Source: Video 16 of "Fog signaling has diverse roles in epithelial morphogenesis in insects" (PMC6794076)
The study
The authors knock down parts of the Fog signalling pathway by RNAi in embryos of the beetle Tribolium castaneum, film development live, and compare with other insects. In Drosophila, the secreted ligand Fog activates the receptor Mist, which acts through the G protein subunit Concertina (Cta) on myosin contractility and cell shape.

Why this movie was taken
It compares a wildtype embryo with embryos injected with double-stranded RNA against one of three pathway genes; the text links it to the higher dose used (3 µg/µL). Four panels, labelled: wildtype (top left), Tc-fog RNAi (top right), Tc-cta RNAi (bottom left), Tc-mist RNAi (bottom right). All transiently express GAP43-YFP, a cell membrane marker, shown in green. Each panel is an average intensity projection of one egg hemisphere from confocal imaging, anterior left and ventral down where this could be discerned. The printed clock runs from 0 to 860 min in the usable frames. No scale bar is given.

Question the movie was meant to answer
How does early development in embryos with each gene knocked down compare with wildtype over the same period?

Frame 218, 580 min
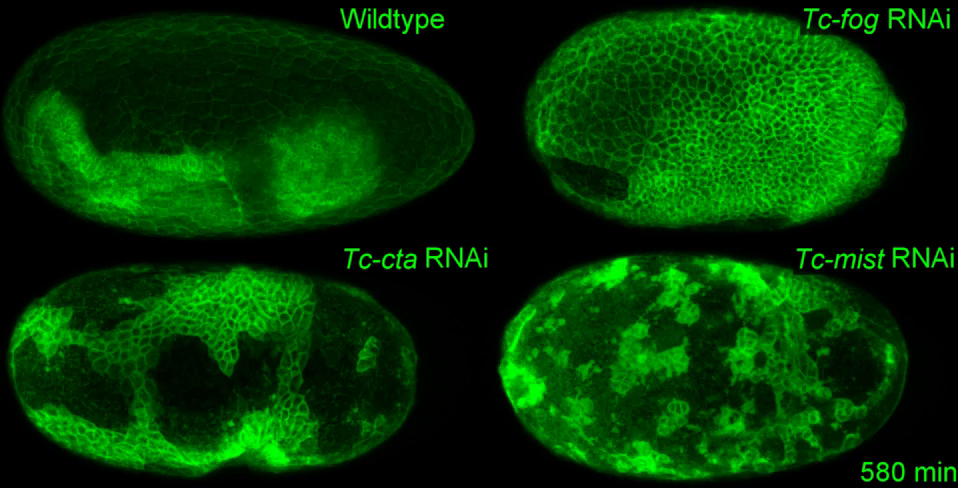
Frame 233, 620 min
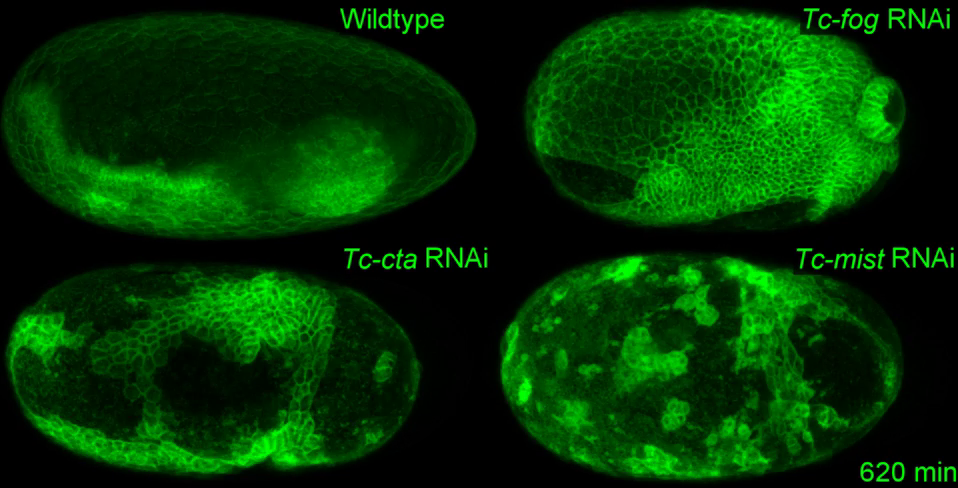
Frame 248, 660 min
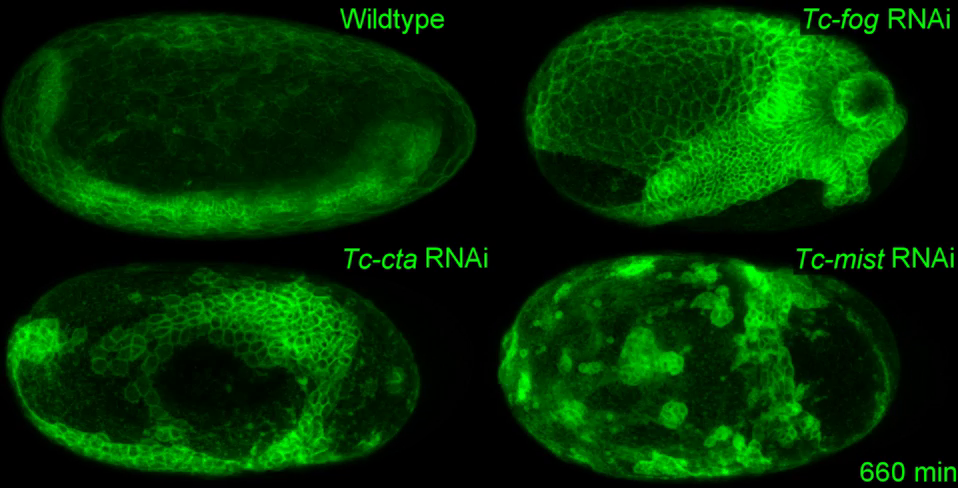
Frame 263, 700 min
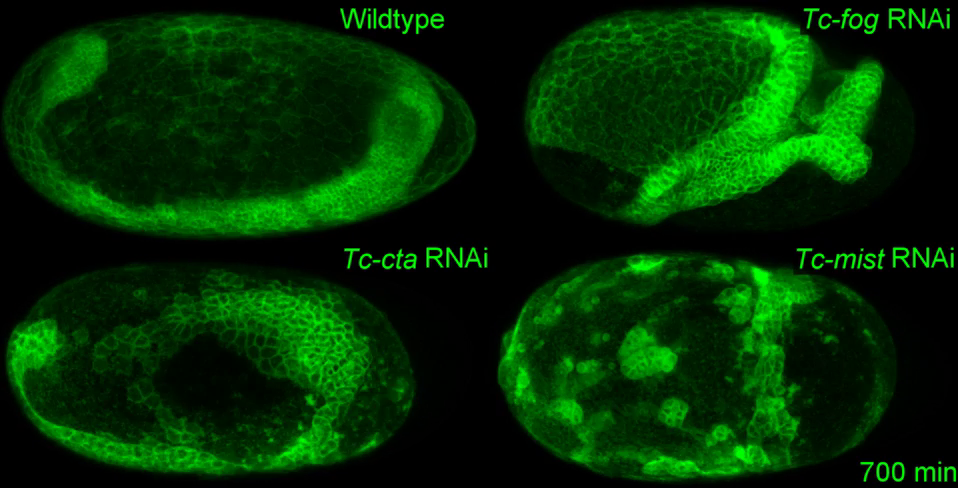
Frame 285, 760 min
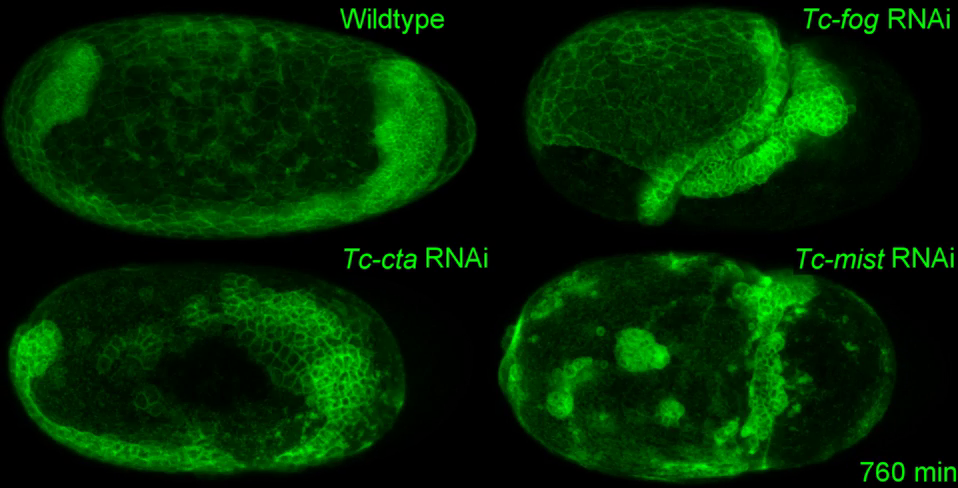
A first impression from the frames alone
The germ rudiment condenses outward into a hollow cup instead of folding in. Frames: posterior cells crowd, the pole swells into a knob by 580 min, opens into a thick-walled cup at 600 to 680, and collapses into an external mass by 760. Anterior cells widen meanwhile. Inference: condensation and tissue identity may survive low Fog, with the pathway setting the direction of bending. A crowded sheet without apical constriction could buckle outward passively.

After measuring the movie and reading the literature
Beetle embryo's rear tissue bulges into a ring
In one beetle egg with the Fog signal knocked down, rear tissue that should fold inward formed a surface knob and then a ring around a dark centre, seen clearly in 3 of 17 knockdown eggs and possibly a known misplaced ball of germ cells joined to the rolled edge of a gap in the cell layer.

What cannot be tested comes first. No germ-cell marker, myosin signal, force measurement or section exists for the main egg, and tracking its healed gap to the later knob failed. Cause is therefore untested.

What is seen is an unusual shape. In a normal beetle embryo, cells at the rear pole constrict and fold into the egg. In the Tc-fog egg of Video 16, a bulge appears at about 520-540 min, becomes a knob, and at 600-660 min is a thick ring with a dark centre. Posterior cells crowd and anterior cells widen. The first reader saw this correctly, with limits. There is one real image per 20 min. The knob never passes the egg's earlier outline, because surrounding tissue has sunk. The final mass owes much to a second, ventral tear and to tissue retracting off the pole. Hollowness is not shown.

A clear ring occurs in 3 of 17 scoreable knockdown eggs: this one, a Tc-mist egg in Video 17, and a weak Tc-fog egg filmed in Videos 14 and 15. In the last two, the ring grows beside or around a visible posterior gap. The Video 14 section shows an outward-facing lobe beside a deep notch, yet that egg later folds and buries the lobe. The count also speaks against a simple gap explanation: all 12 Video 17 eggs show some posterior gap but only one makes a clear ring, and just two gap-free eggs were available.

Much of the background is already published. The source paper reports failed folding, a germband at the surface, holes, a posterior ball of putative germ cells outside the epithelium in 85% of scored embryos, and a gut that points outward; it suggests that Fog orients gut invagination. The ring is not described in the passages read, and the high-dose figure shows an earlier stage. Only the ring is left as new.

I infer, at about 45%, that the ring combines the known external posterior tissue with the rolled edge of a gap. Plain tearing of a defective sheet is a serious rival (about 28%). Reversed bending is possible (about 20%) but most knockdown eggs do not show it. Filming germ-cell-marked eggs end-on, with and without posterior gaps, would decide.

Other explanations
1. Reversed bending of the primitive-pit region, the first reader's idea (about 20%). For: convex lobe in Video 14; external hindgut later (84%, N=19, Tc-cta). Against: no ring in 14 of 17 knockdown eggs; the knob stays within the earlier egg outline; the Video 14 egg still folds and buries its lobe. No myosin or force test.

2. Tearing and retraction of a defective high-dose sheet, ring being only a hole's rim (about 28%, raised). For: a ventral tear and retraction occur together; gaps are ubiquitous in Video 17; variable disintegration is reported at 3 µg/µL. Against: a closed-looking knob precedes the opening by about 60-80 min.

3. Dying tissue or inverted serosa (about 4%). For: other high-dose eggs disintegrate. Against: ring cells are small, bright and cohesive. No death or serosa marker.

4. Imaging artefact (about 3%). Against: seen in three eggs and in section. The hollow appearance itself remains limited by projection.

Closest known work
PMC6794076 (opened; nearest): same knockdowns, failed infolding, external posterior ball, holes and outward gut. What is left as new is only the ring-shaped cup beside a gap, in 3 of 17 eggs.
PMC6047830 (opened, a check, passages): normal Tribolium condensation and folding of the presumptive amnion; the passages read contain no Fog knockdown or outward ring.
Not opened, openings only: PMC5649079 (Tribolium limb buds growing inward, opposite direction, different tissue); PMC11961693 and PMC6218478 (basal or non-apical folding in fly wing discs). Four searches found no posterior ring in Fog knockdown, a limited search.

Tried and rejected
Gap-to-knob tracking by optical flow: forward and backward disagree. Through-hole test by grey level: inconclusive. Knob pushing beyond the egg: rejected. Gap as predictor of ring: 3 of 15 against 0 of 2, not informative. My earlier statement that fog row 3 of Video 17 is gap-free was wrong; a small transient posterior gap is visible at frame 30. The double-knockdown close-up in a check was cropped to the wrong pole; a check is used instead. Image correlation confirmed only the cta duplicate (0.72); for fog and mist it was at most 0.40 and 0.26, so other duplicates are not seen but not excluded.

